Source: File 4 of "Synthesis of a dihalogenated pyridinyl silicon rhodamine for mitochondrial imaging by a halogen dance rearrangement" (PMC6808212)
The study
The authors make a near-infrared silicon rhodamine dye (dye 15), intended for imaging mitochondria in living cells, and test its optical properties, where it goes in human cell lines, and whether it is toxic.

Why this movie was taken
It belongs to the toxicity test, which compares cells given 1 µM dye 15 for 1 h, then washed, with untreated cells. The file caption calls this one of two independent untreated controls. The supplement numbers its movies differently (controls S2 and S3, dye-treated S4 and S5), so the condition is not fully certain. Living human U2OS bone osteosarcoma cells were filmed on a HoloMonitor M4 holographic microscope in an incubator. There is no fluorescent marker: colour shows height, from green (0 µm) through black, grey and white (about 7 µm) to red (12 µm). Single panel, field drawn as a tilted surface; ruler 0 to 300 µm. One image every 30 min for 14.5 h (30 frames); no clock is printed.

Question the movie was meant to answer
How often do the cells divide during the recording, and how long does each division take?

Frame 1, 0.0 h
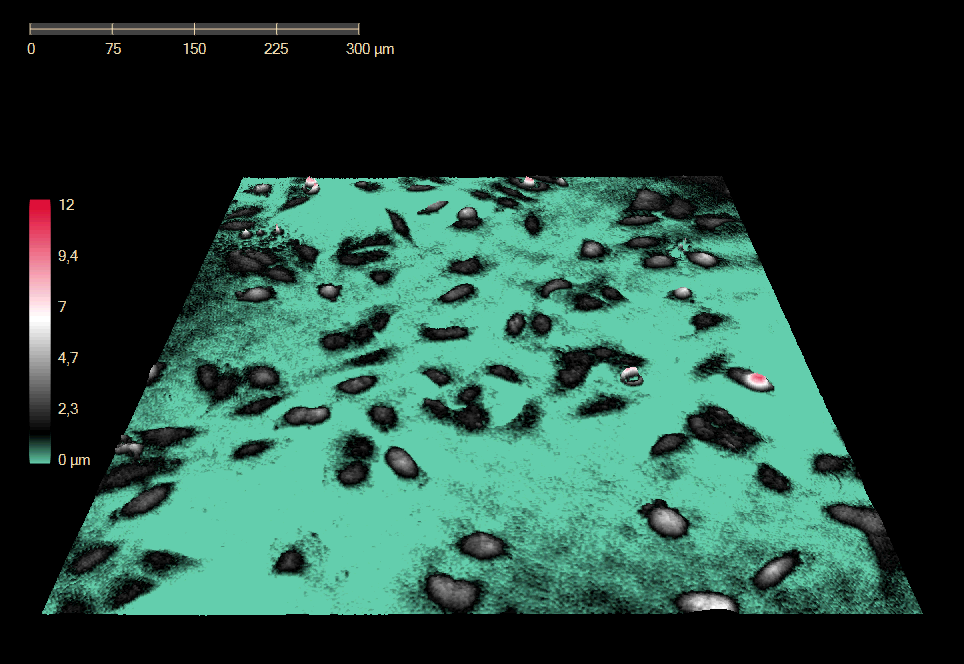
These are U2OS osteosarcoma cells, growing as single cells and small groups with open substrate between them. An adherent cell in interphase is held flat by focal adhesions and actin stress fibres; its nucleus and surrounding cytoplasm form the thickest part, and its thin lamella nearly vanishes into the zero-height background. On entering mitosis, such cells normally loosen their adhesions, build a tense actomyosin cortex and swell slightly, becoming tall and round so that the spindle has room. After cytokinesis the daughters flatten again. Height can therefore report division without a label, although dying cells also round up, and 30 min sampling will time mitosis only coarsely. As a probable untreated control, this film should give the baseline against which any slowing or arrest by a mitochondrial dye is judged.

At the start most cells are in the spread state, with bodies only about 2–5 µm high, as expected for an asynchronous, mostly interphase population. A few stand out: an elongated cell near the right edge reaches about 10 µm, two bodies at the back border (one toward the left, one near the middle) about 9 µm, and a compact, ring-like one near the centre about 8 µm, its hollow probably a height-reconstruction error. Any of them could be mitotic, poorly attached or dying. Two small neighbouring cells near the centre may be recent daughters; a single frame cannot establish that.

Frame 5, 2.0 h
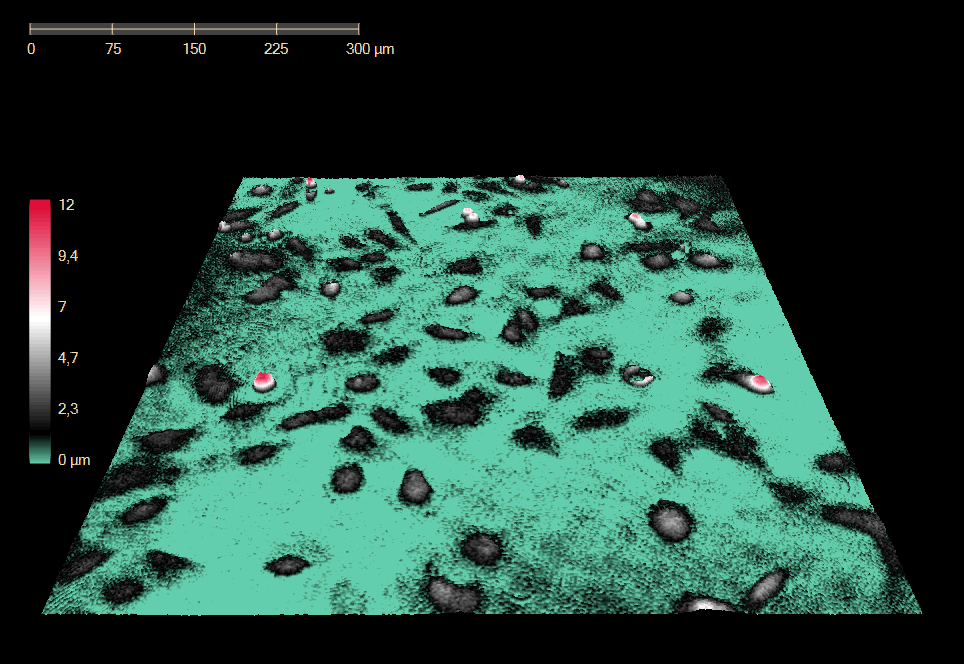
At least three cells have probably entered mitosis, and two already seem to be dividing. One toward the back centre and one toward the back right were low at 1.0 h, stood as compact domes near 10–12 µm at 1.5 h, and are two-lobed by 2.0 h. That sequence fits rounding, then anaphase and cytokinesis, when an actomyosin ring pinches the cell between the separating chromosome sets. Rounding to visible cleavage thus took under about an hour, within the usual range for human cells, though the daughters have not yet spread. A third cell, at the left, was flat until 1.5 h and is now a tall sphere, probably in prometaphase or metaphase.

The elongated tall cell at the right edge and the ring-like cell have stayed tall throughout without splitting, so ordinary mitosis now looks less likely for both; poor attachment, arrest or death remain possible. The small central pair came into contact and partly separated while staying low, so their kinship remains unresolved. Other cells shift and reshape as they crawl.

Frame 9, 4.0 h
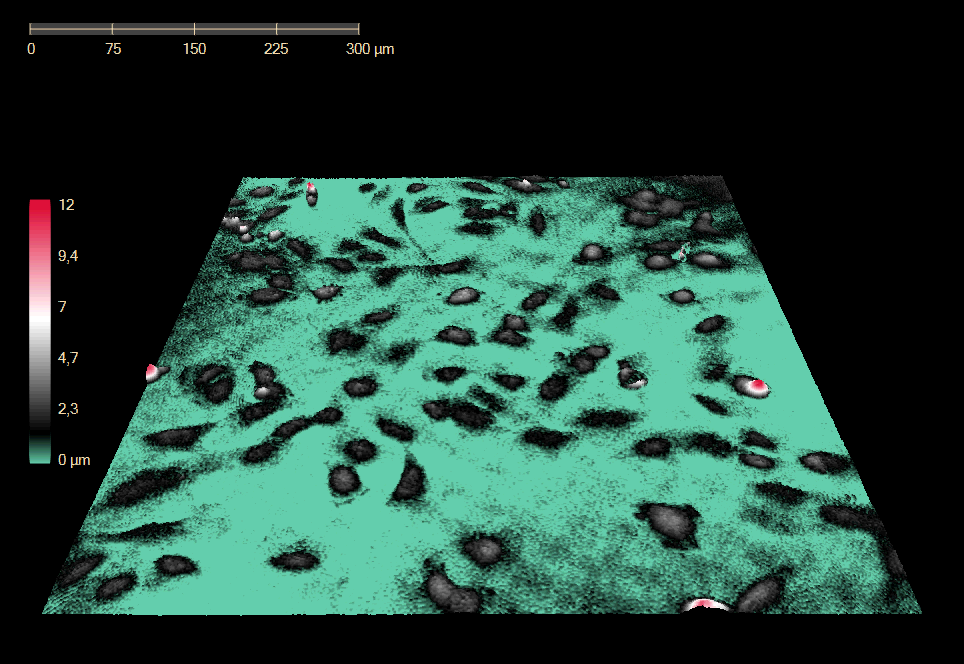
The three mitotic cells have left the rounded state, and their probable daughters are re-spreading, presumably as cortical tension falls and integrin adhesions re-form. The left-hand sphere was elongated and lower by 2.5 h, consistent with anaphase or telophase, then flattened by 3.0 h. By 4.0 h it looks like two low bodies with a small tall knob between them. The knob could be part of a daughter still rounded; a clean two-way split is not certain. The two back cells had already flattened by 2.5 h. For all three, rounding to flattening fits within about 1.5 h.

Two cells at the left and front borders are now tall, probably newly rounding, though both are cut by the field edge. Several broad, low patches now appear as separate cells without ever rounding, so they are more likely neighbours pulling apart than divisions. The tall right-edge cell has compacted but still not split after 4 h; the ring-like cell is now partly low.

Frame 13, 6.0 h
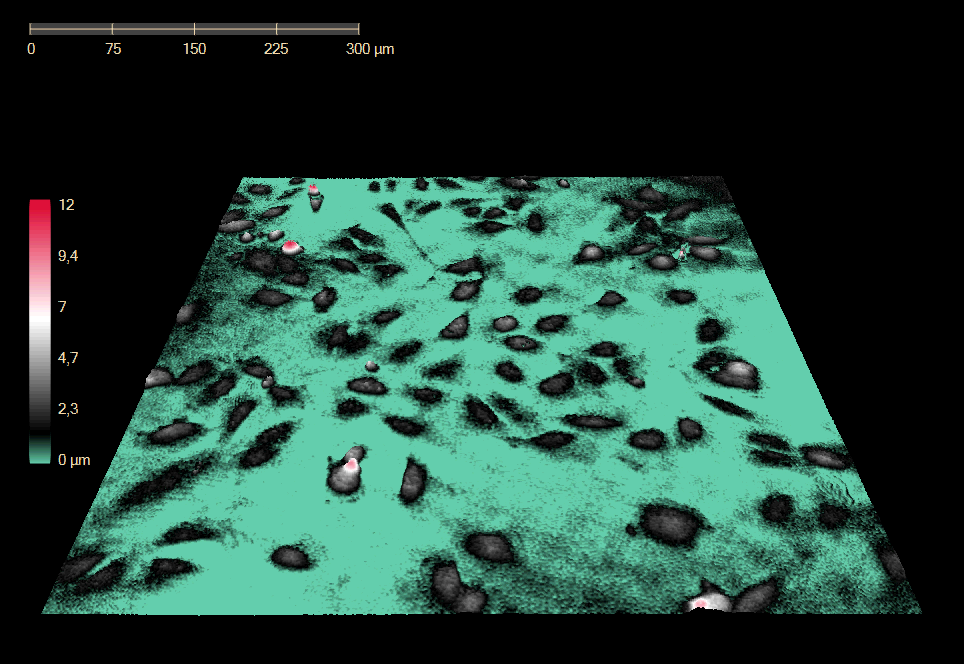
Mitosis continues asynchronously, and one division is now well bracketed. In the front-left pair, the rear cell is flat at 5.0 h, a dome of about 10 µm or more at 5.5 h, and by 6.0 h a narrower peak beside a lower new body. This is probably cytokinesis with one daughter already lowering, so entry to cleavage took under an hour. The front-border cell stayed round from 4.0 to 5.0 h, became two-lobed at 5.5 h and is lowering by 6.0 h, a slower course, though the field edge hides part of it. A back-left cell rounded by 5.5 h and is still tall. The left-border cell flattened, but no split is visible.

The left-hand division is now clear: two low cells have drawn apart by 5.5–6.0 h, and the small knob stays upright between them. It is therefore probably a shed fragment or bleb, not a daughter that failed to spread.

The right-edge cell rose to about 12 µm at 4.5–5.0 h, then dropped and broadened, and low material now lies along its front side; late mitotic exit with a hidden cleavage is possible, as is simple re-spreading. The ring-like cell lost most of its height by 5.0 h, leaving a small compact body at the end of a thin, flat cell. It may have re-attached and left a fragment, or it may be a dying remnant against a neighbour; height cannot decide.

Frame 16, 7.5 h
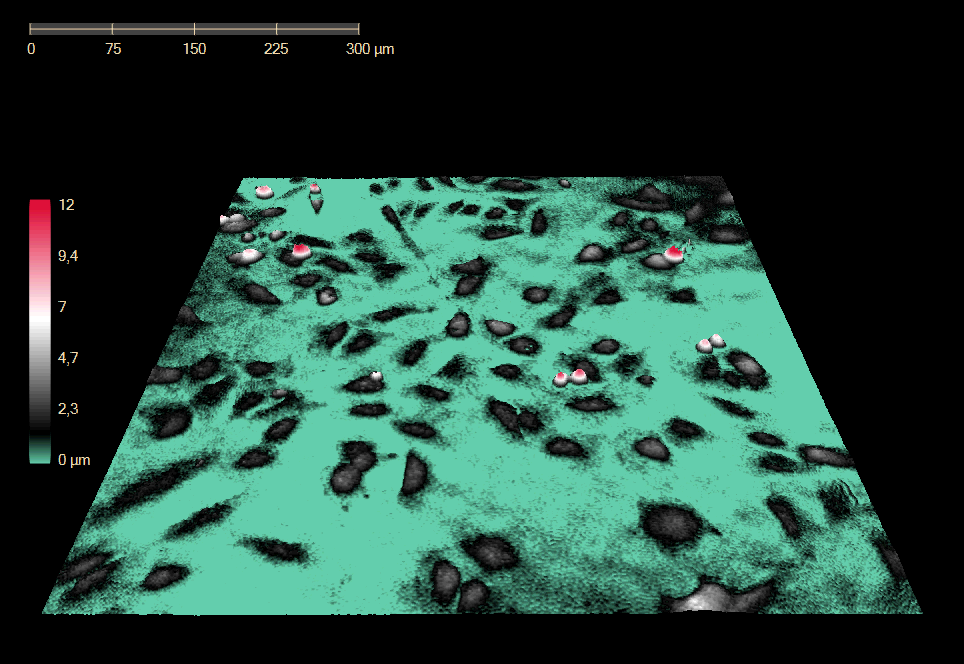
Mitotic entry clusters in this interval, and two cells give the clearest divisions so far. One right of centre and one toward the right edge were flat at 6.5 h, single domes near 10–12 µm at 7.0 h, and paired round bodies by 7.5 h. Rounding, chromosome separation and furrowing thus fit within an hour. Both pairs remain tall, so their cortices are probably still contracted and adhesion has yet to return.

A cell at the back-left border peaked at 7.0 h and is already lower and lobed, probably dividing, though the edge cuts it. A back-right cell has stayed tall since 7.0 h, and two more back-left cells have risen at 7.5 h. In contrast, the back-left cell rounded at 5.5 h is still an unsplit dome after 2 h. Delayed anaphase is possible, for instance if unattached kinetochores keep the spindle checkpoint active, but height alone cannot exclude detachment or death.

The front-left dividing cell flattened by 7.0 h; its daughters lie low beside the neighbour, completing rounding to re-spreading in about 1.5–2 h.

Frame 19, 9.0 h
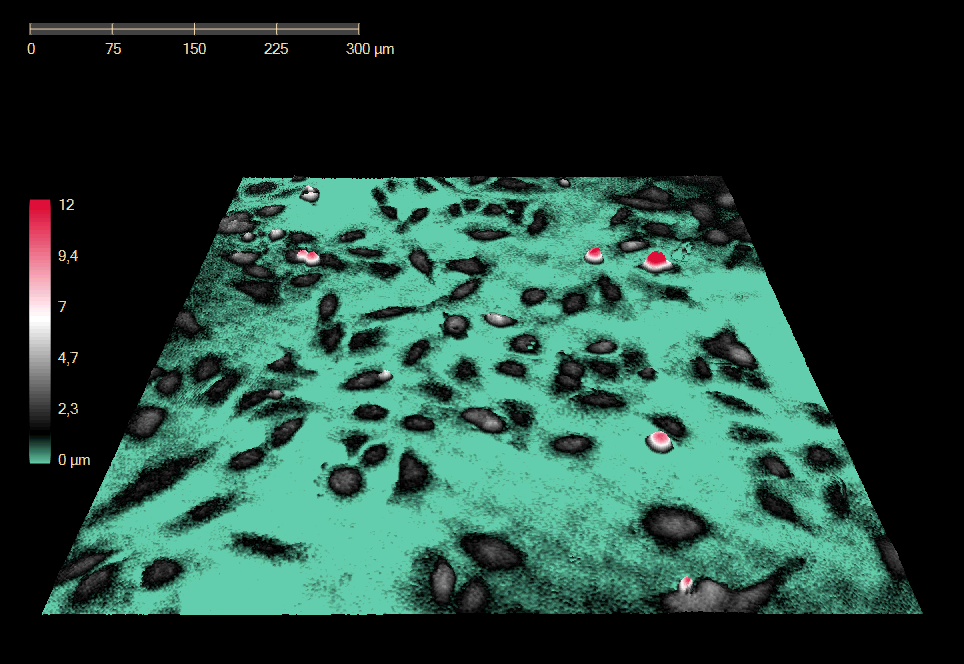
The slow back-left cell now appears to divide: rounded since 5.5 h, it elongates by 8.5 h and is two-lobed at 9.0 h. About 3–3.5 h of rounding before cleavage fits a delayed anaphase, possibly through prolonged checkpoint signalling, and makes death less likely.

Most others are faster. The two clear pairs from 7.5 h lowered by 8.0 h, and the one right of centre lies as two low neighbours by 8.5 h, so rounding to re-spreading took roughly 1–1.5 h. Both recently risen back-left cells became paired or two-lobed at 8.0 h and flattened by 8.5 h. A central cell rounded at 8.0 h, elongated at 8.5 h and is low at 9.0 h, but no separate daughters are resolved.

Entry continues: a back-right cell rounded by 8.5 h and a cell toward the right front by 9.0 h. The back-right cell tall since 7.0 h pressed against a low neighbour at 7.5–8.0 h; at 8.5 h both stand as one tall mass with a two-humped base. The neighbour has therefore probably rounded too, although the tall cell riding up onto it would look similar. The tall cell itself has not visibly split, and may be delayed in mitosis.

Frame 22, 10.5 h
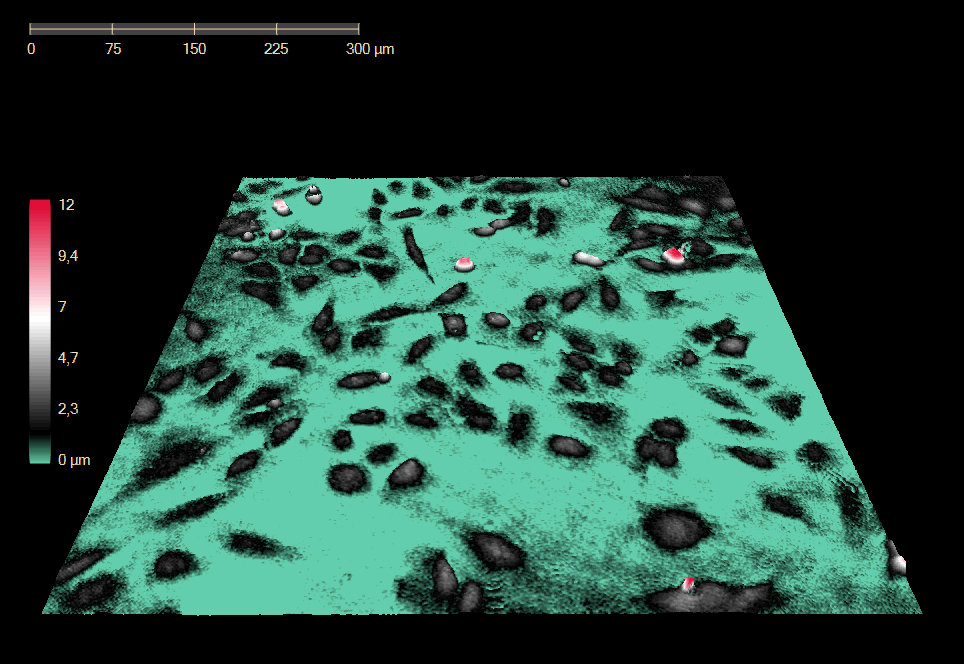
Cells keep passing through mitosis mostly on the fast schedule. The right-front cell, rounded at 9.0 h, is a cleaved pair at 9.5 h, a low joined pair at 10.0 h and two flat neighbours at 10.5 h. Its furrow thus closed within about 30 min, with adhesion probably returning in the next hour. A back-right cell was low at 9.0 h, domed at 9.5 h and a low pair by 10.0 h; a back-centre dome at 10.0 h is already a low, linked pair. A right-front border cell was tall at 10.0 h and is lower at 10.5 h, but the edge cuts it.

The back-right cell rounded by 8.5 h elongates only at 10.5 h, suggesting anaphase after about 2 h. The slow back-left cell's lobes have flattened, supporting completed division. Another back-centre cell is newly round, and a back-left one, domed at 10.0 h, is elongating.

Around the cell tall since 7.0 h, two low bodies emerged at 9.5–10.0 h where only one neighbour had been. That neighbour has probably rounded and divided against it, while the tall cell itself remains unsplit, so a long delay or poor attachment now seems likelier than mere piling. The body at the back-left border, tall since the start, has also never flattened or divided and is probably a poorly attached or dying cell. Such persistent peaks, like the small ones beside flat cells, should not be counted as mitoses.

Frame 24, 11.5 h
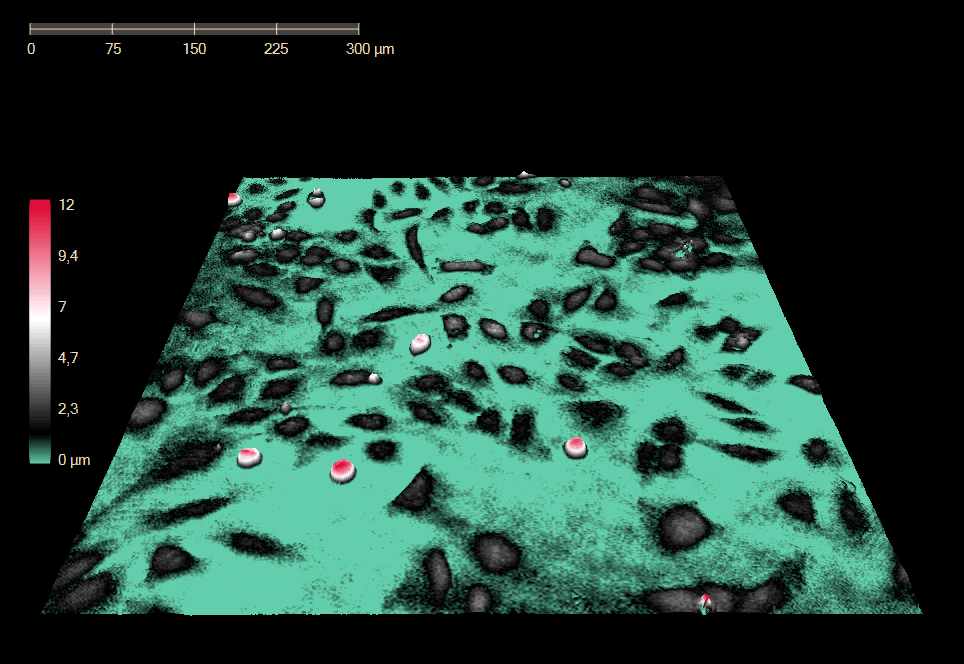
A new cluster of cells enters mitosis as the previous group finishes. The front-left cell was flat at 10.5 h, a dome with a ragged low fringe at 11.0 h, and a taller, smoother sphere at 11.5 h. The fringe is probably lamella still retracting while the actomyosin cortex tightens. Three more cells (one to its left, one right of centre, one central) rounded only within the last half hour, as did a back-left border cell by 11.0 h.

The back-centre dome gives a well-bracketed division: round at 10.5 h, two tall lobes at 11.0 h, and a low, still-joined bar at 11.5 h. The back-left tall cell became two low bodies by 11.0 h. The back-right cell rounded since 8.5 h has flattened into a low, elongated, lobed shape, consistent with late cytokinesis after a delayed anaphase.

The cell tall since 7.0 h collapsed by 11.0 h without resolvable daughters. Hidden cleavage, exit without division, re-adhesion or death all remain possible.

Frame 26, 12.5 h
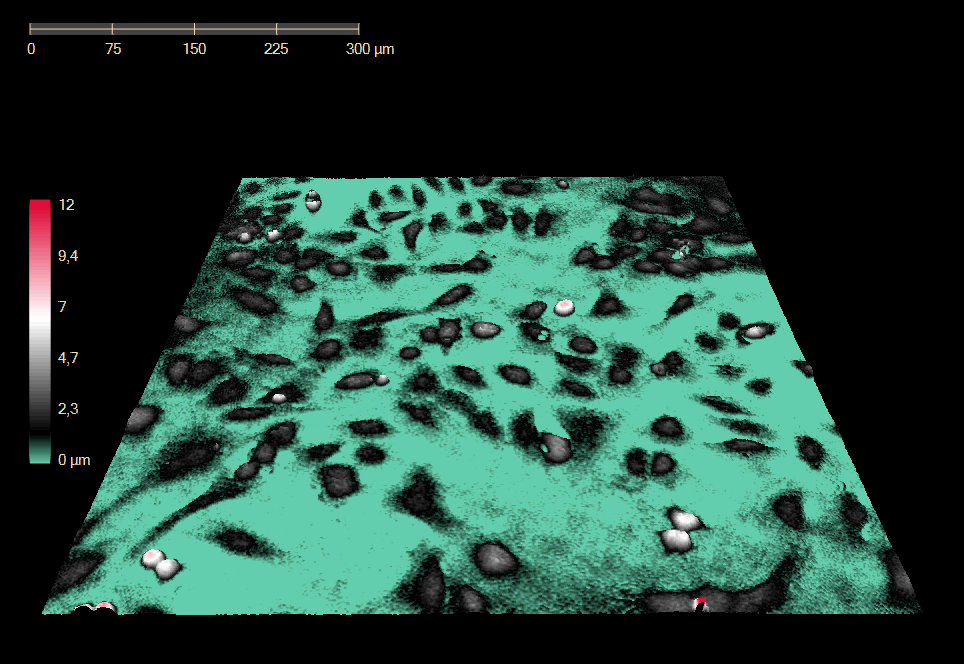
Several cells complete mitosis here while others begin it, again mostly on the fast schedule. The large front-right cell and a front-left cell were flat at 11.5 h, single domes at 12.0 h and tall pairs at 12.5 h. Mitotic rounding, anaphase and furrowing therefore fit within an hour, and the daughters' cortices are probably still contracted. A front-left border cell rose in step and now shows two peaks, though the edge cuts it.

Of the earlier cluster, the central cell became two low bodies by 12.0 h, now separated. The one right of centre was a tall pair at 12.0 h and is a low, two-lobed body at 12.5 h. The left cell stayed round until 12.0 h, then became low bodies in line with a neighbour, probably daughters. The front-left sphere collapsed into a low two-lobed shape by 12.0 h, but now looks like one body, so its division is unproven.

Two delayed cells also resolve. The back-right cell rounded from 8.5 h is now two touching low bodies, confirming division. Where the long-tall cell collapsed at 11.0 h beside one low body, three low bodies now lie, so a hidden late cleavage looks likelier than exit without division, although the crowding prevents proof.

Another cell behind the centre has newly rounded. At the right edge, the cell that was tall for the first five hours is rising again, without a clear dome.

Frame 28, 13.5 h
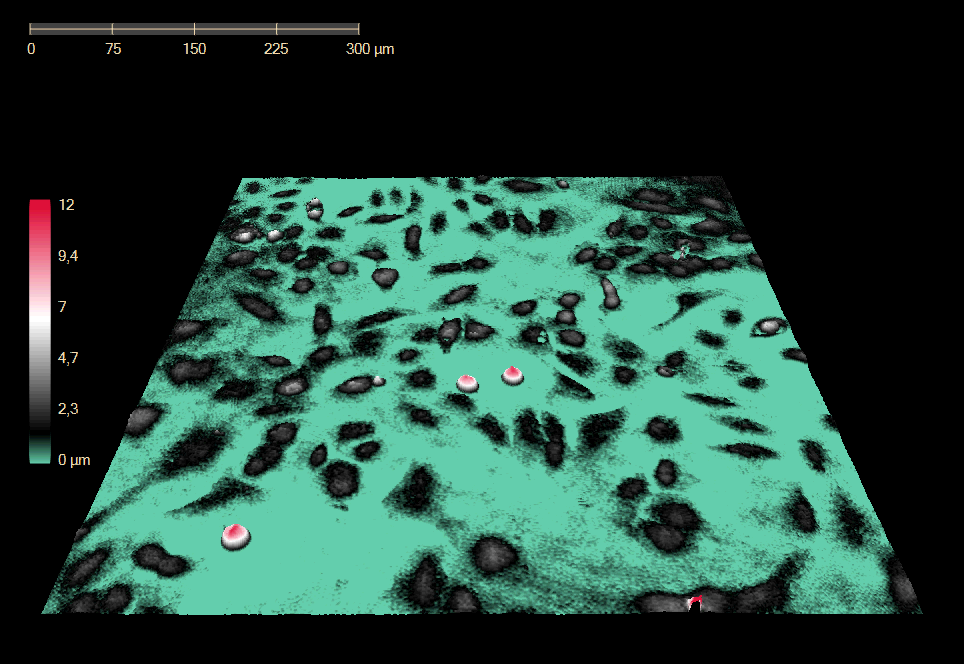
The cells that cleaved around 12.5 h now re-spread while others take their place in mitosis. The large front-right pair and the front-left pair fell from tall lobes to low, touching bodies by 13.0 h and are flatter at 13.5 h, so rounding to re-spreading took about 1–1.5 h. Their contact may include a midbody bridge, which height cannot resolve. The border cell has left two low bodies, supporting division. The pair right of centre has stretched into two low bodies in line, so that division is complete or nearly so.

Beside the front-right pair, a third low body has moved up from behind. It is one of the two daughters of the right-front cell that cleaved at 9.5 h, crawling away from its sister, and not a product of the new division.

The newly round cell behind the centre stayed domed to 13.0 h, then became two low bodies by 13.5 h; anaphase, furrowing and much of the lowering fit between two frames. Its right-hand neighbour was flat at 12.5 h, domed at 13.0 h and is now a low elongated bar, probably in late cytokinesis, although no separate daughters are resolved.

Two adjacent central cells and one at the front left rounded within the last half hour, probably entering mitosis. The right-edge cell still forms no clean dome.

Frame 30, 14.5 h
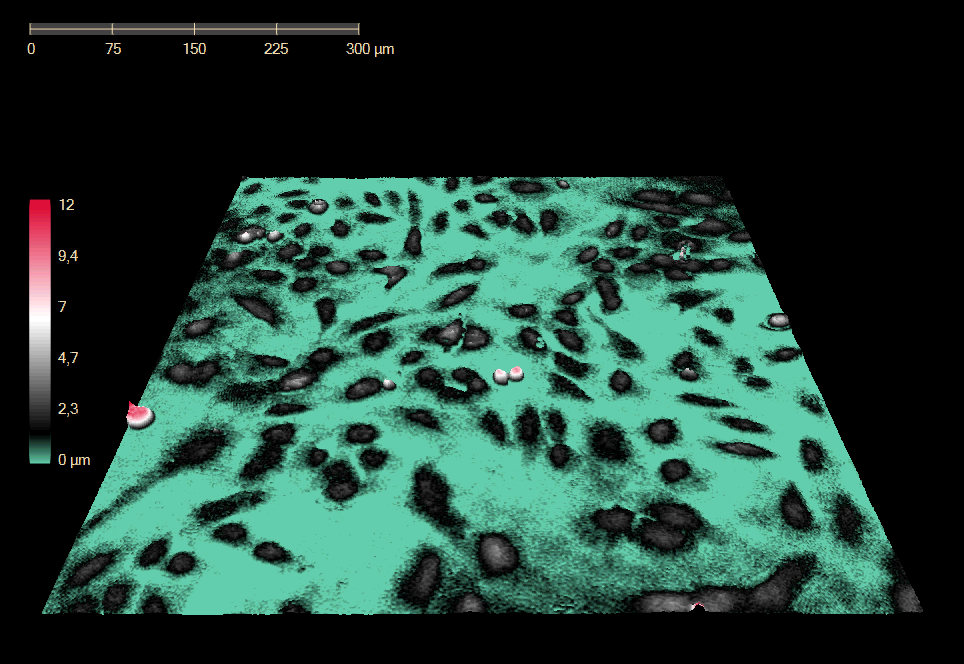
All three cells that rounded by 13.5 h have now cleaved, but not in step. The left central and front-left cells were already paired and lower at 14.0 h, and their daughters lie flat by 14.5 h, so rounding to re-spreading took about 1–1.5 h. The right central cell stayed domed at 14.0 h and is only now a tall pair; its metaphase probably lasted longer, perhaps because chromosome alignment finished later. A back-left cell was compact but low at 13.5 h, a tall pair at 14.0 h and a low, notched body at 14.5 h, so its rounded metaphase fell between frames. The earlier front-left daughters have moved apart, as expected once any bridge is cut. The front-left sphere of 11.5 h, single-looking at 12.5 h, now lies as two low bodies, which supports its division. The bar behind the centre is flatter and notched but still joined. A left-border cell has newly risen, though the edge cuts it.

Mitotic entry thus continues to the end. Most clear divisions took about 1–1.5 h, with occasional delays of 2–3.5 h before cleavage: a probable baseline for untreated cells, limited by 30 min sampling.

